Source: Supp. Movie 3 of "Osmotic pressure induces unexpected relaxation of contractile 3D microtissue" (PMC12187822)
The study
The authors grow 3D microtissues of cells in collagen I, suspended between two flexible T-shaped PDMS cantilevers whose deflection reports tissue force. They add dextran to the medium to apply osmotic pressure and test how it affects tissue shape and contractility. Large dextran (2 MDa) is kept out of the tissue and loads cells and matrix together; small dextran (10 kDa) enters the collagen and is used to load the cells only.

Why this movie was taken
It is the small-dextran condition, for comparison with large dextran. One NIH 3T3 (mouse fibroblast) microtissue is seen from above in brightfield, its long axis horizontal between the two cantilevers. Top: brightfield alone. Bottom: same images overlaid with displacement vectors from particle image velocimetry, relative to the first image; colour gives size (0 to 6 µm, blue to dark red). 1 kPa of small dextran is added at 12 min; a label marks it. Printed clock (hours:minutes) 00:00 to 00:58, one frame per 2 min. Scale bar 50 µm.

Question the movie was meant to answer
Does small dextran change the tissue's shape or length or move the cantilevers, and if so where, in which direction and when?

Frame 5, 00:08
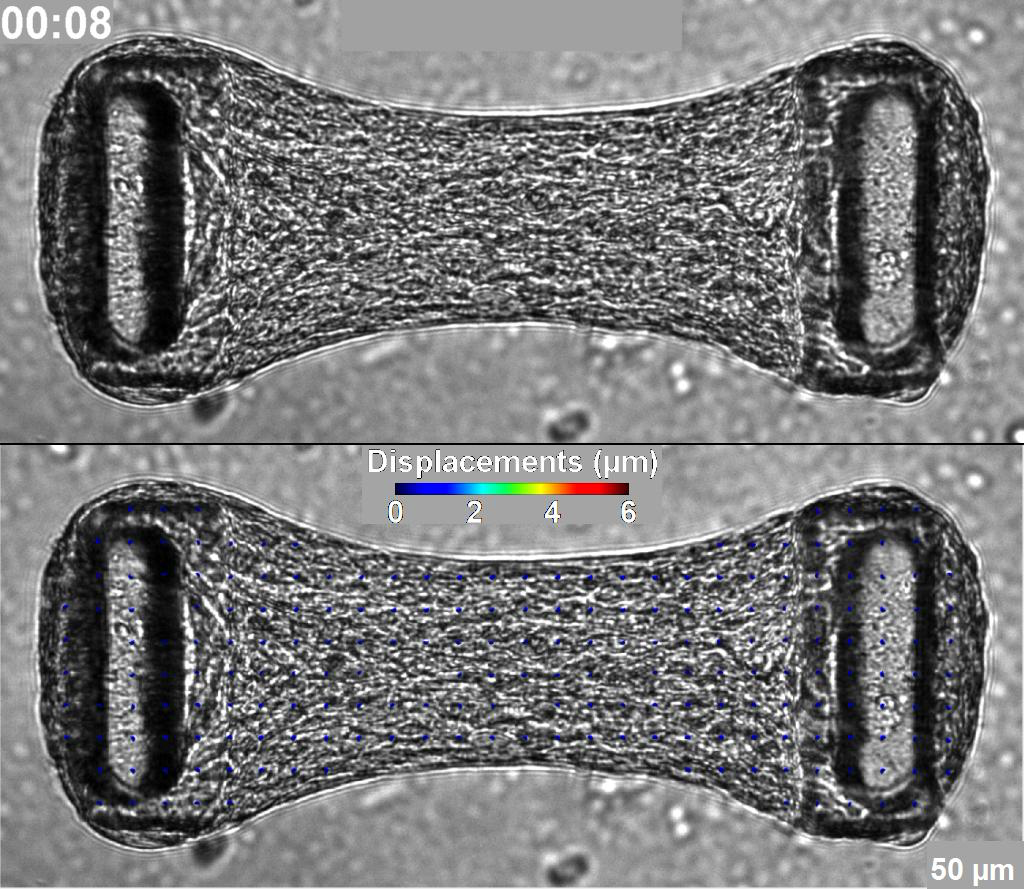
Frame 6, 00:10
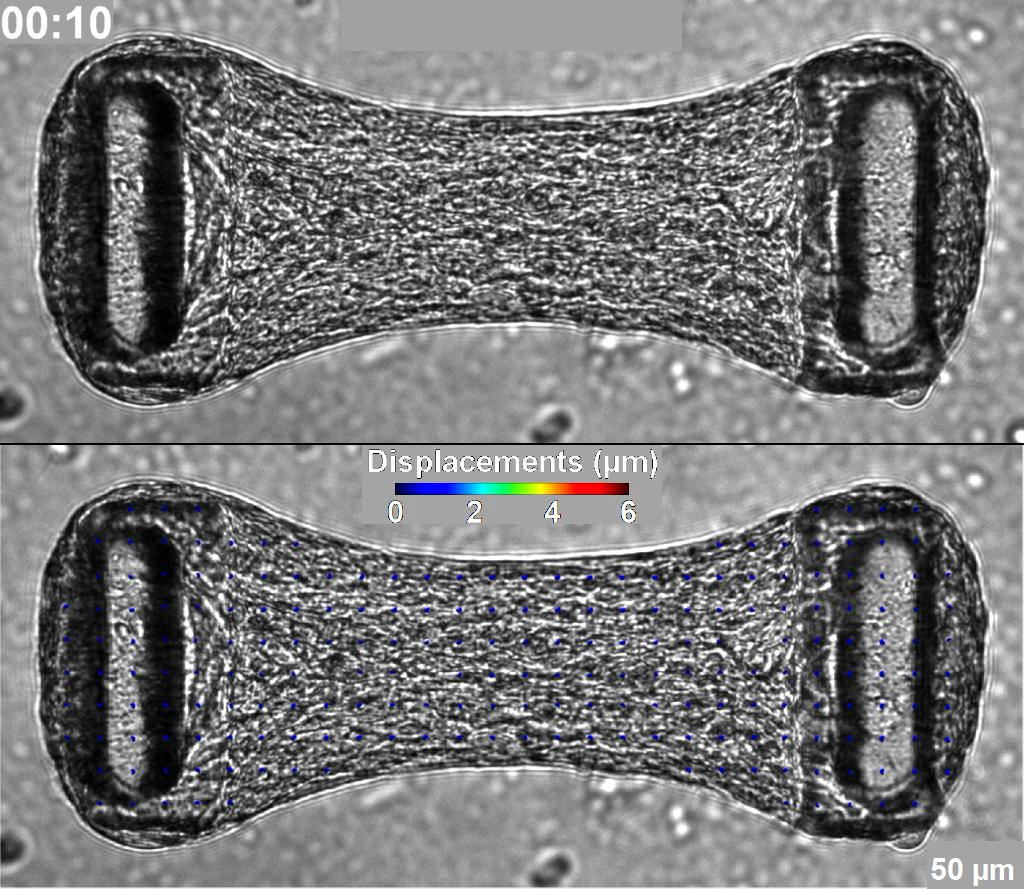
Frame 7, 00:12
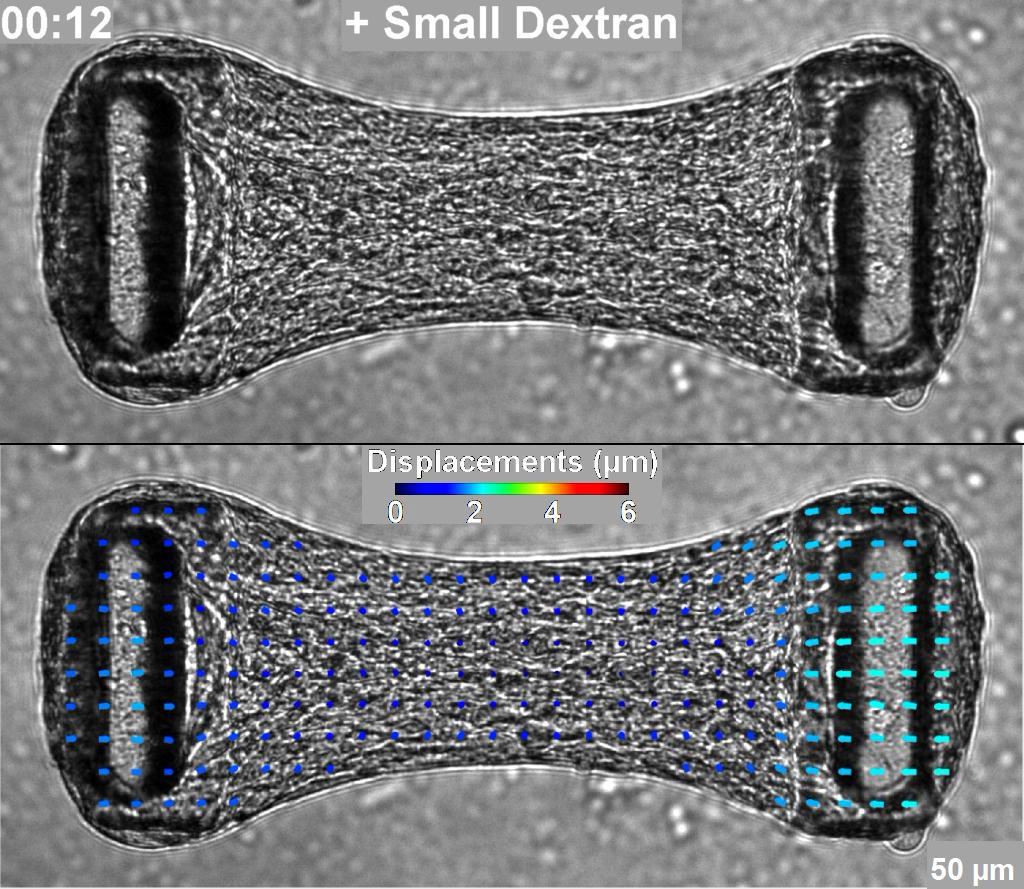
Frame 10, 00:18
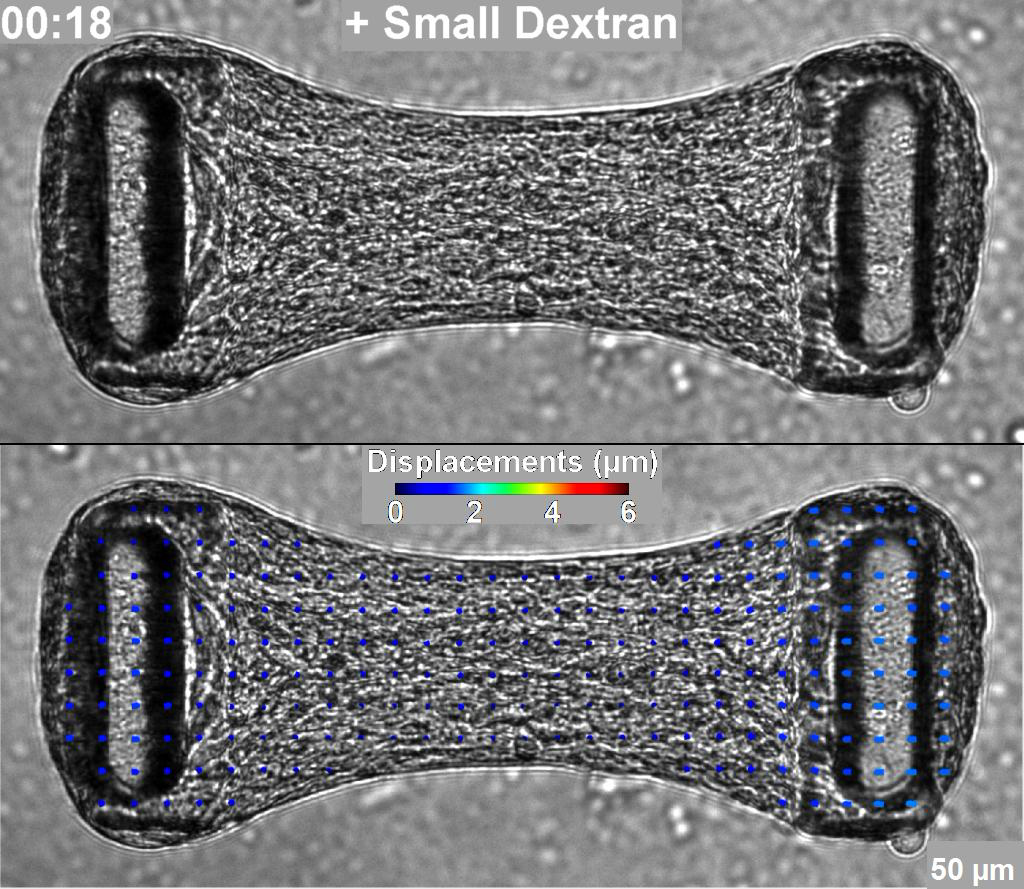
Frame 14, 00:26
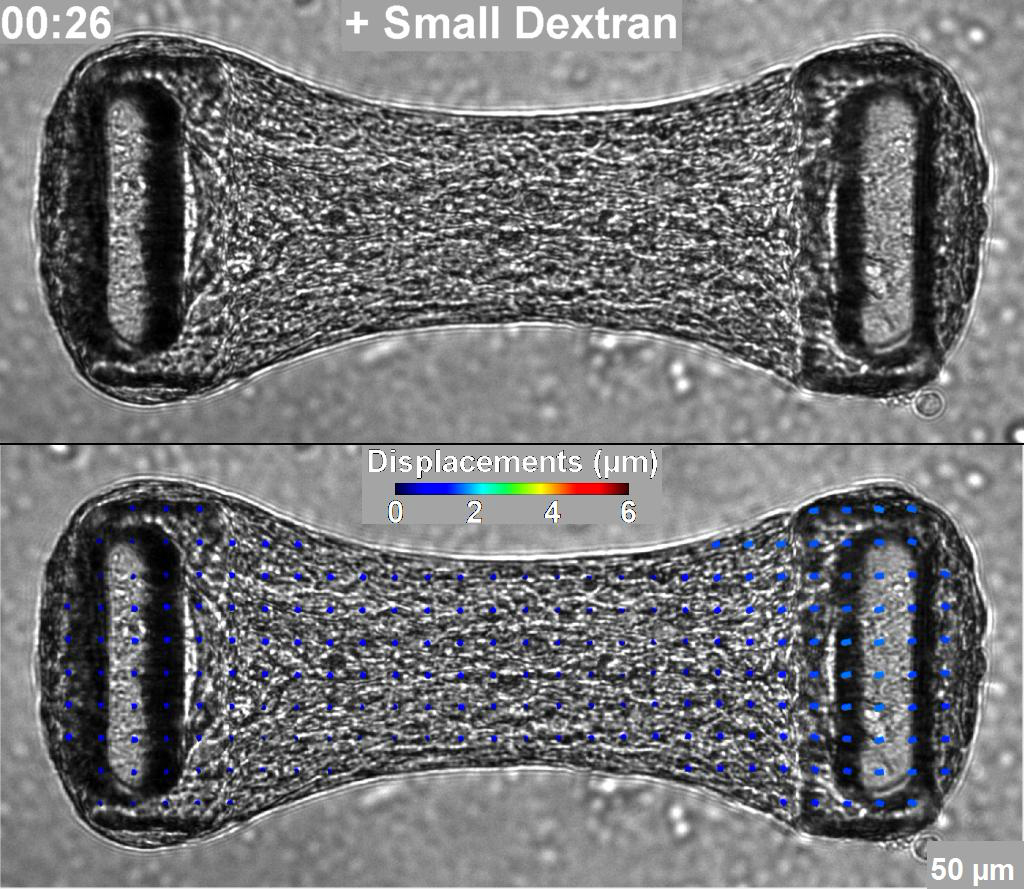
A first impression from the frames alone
Small dextran is followed by a brief shrinkage in length and width, which mostly reverses within minutes. Seen: after a 10-minute baseline with almost no displacement, the first labelled frame (00:12) shows both caps moved inward, one by about 2 µm and the other by about 1 µm, and the waist narrowed by about 1.5 µm. Width is nearly back by 00:18; length is only partly back. Known: a solute that can enter a porous gel draws water out only until it has diffused in. Inference: 10 kDa dextran may briefly act as an excluded osmolyte on the whole tissue, a short form of the large-dextran squeeze, so 'loads cells only' may hold only after several minutes. A short contractile pulse, or cooling or disturbance from the added medium, fits too. One-way flow fits less well because the caps move in opposite directions. With 2-minute frames the true peak may be missed.

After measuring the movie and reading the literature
Tissue narrows briefly after small dextran; shortening lingers
In one filmed strip of fibroblasts in collagen, adding a small sugar polymer was followed within two minutes by about one per cent narrowing, which reversed in about 10 minutes, and about half a per cent shortening, which reversed only in part or not at all; the source paper already describes the narrowing and plots a matching small rise in force.

What could not be tested comes first. The set has one small-dextran tissue, no medium-only movie and no record of dextran entry over time. The cause is therefore untested; what follows is motion seen in one tissue.

The onset is real. In the first frame after addition, both caps have moved toward each other, by 3.0 µm in total (0.6%), and both waist edges have moved in, narrowing it by 1.6 µm (1.2%). Background debris stays still. The tissue between the caps shortens by 0.47%, and the same measurement reads a synthetic 0.50% strain correctly and ignores blur.

The reversal is only partly as described. Width returns within about 10 minutes. Cap separation recovers by about 60%, but shortening inside the tissue does not: it is 0.47% at 00:12, 0.40% at its smallest and 0.62% at 00:58. Results from different cap regions also disagree late in the movie. So the narrowing is a pulse, while the shortening mostly lingers. Cell movement and changed contrast make the late length less certain.

The proposed short form of the large-dextran squeeze fits the width at best. Large dextran narrows the living tissue by up to 6.5 µm, but lengthens it from the first frame, and the decellularised tissue does not shorten either (0 of 2). Width also recovers in the living tissue under large dextran that stays excluded, so recovery is not evidence of dextran entry. Simple diffusion estimates are faster than the recovery seen.

The shortening may instead be a small tension rise on adding liquid. Fresh-medium controls in Fig. 2c end near 1.06 of initial force, as large as the small-dextran force peak in Fig. 2b. Against this, mean force in Fig. 2b falls back almost to its start, and the medium-only curve in Supp. Fig. 1b could not be opened.

The source paper already has the observation. Its text and the movie legend describe the transient transverse compaction, and Fig. 2b (legend n > 25) plots the force rise of about 0.5 µN, near the 0.7 µN predicted from cap motion. The text does not discuss that rise. Figs 1, 3 and 4 add no time course for small dextran. The nearest other paper opened, PMC8064752, measured gel beads before and 45 minutes after pressure.

What is left is small: a force rise that is plotted but not discussed, and a lingering shortening in one tissue. A sham addition filmed every few seconds, with fluorescent 10 kDa dextran alongside, would show whether either belongs to dextran.

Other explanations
A. One transient osmotic squeeze on both axes (about 15%). For: both axes shrink together and caps and width relax at similar rates. Against: inner strain does not recover; neither large-dextran tissue (0 of 2) shortens.
B. One contractile or medium-addition response for both axes (about 35%). For: more tension pulls caps in and can draw free edges in; 0 kPa control near 1.06. Against: waist returns fully while inner shortening persists; no sham movie to test width.
C. Cell volume loss and regulatory recovery (about 10%). For: small dextran is meant to load cells. Against: 1 kPa is under 1 mOsm (established physics), and the group's model calls cell volume change negligible at such pressures.
D. Artefact for the onset (under 5%): background static, caps opposite, inner gradient, blur test null. Contrast change and cell movement may still affect the late length values.
E. One-way flow (under 5%): motion is inward from all sides.

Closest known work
PMC12187822 (source; opened): the same observation; width stated, force rise plotted. Left over: the undiscussed force rise, the persisting inner shortening in one tissue, and the brief-exclusion idea.
PMC8064752 (Dolega 2021, eLife; passages opened), nearest other paper: same method. Small dextran compresses Matrigel beads by 2.5% at 5 kPa and has no measurable effect on spheroid volume up to 10 kPa; beads were measured before and 45 min after, so a minutes-long pulse would be missed; no force readout.
PMC8064746 (Insight; opened): no transient.
PMC10048562 (hydrogel particles, large dextran) and PMC8649806 (single-cell poroelasticity): abstracts only. Five searches found no closer paper. Brief shrinkage of a gel by a permeating solute is established knowledge, not tested here by a paper.

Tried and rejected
Drift, magnification change and one-way flow. Optical contrast step for the width pulse. Blur as a source of strain. Width recovery as evidence of dextran entry, because it also happens with excluded dextran. My own first conclusion that the shortening simply recovers by 60%: true for the caps, not for the inner tissue. Failed script rerun as a check. Noisy upper background patch and late Movie 1 vertical cap shifts not used.

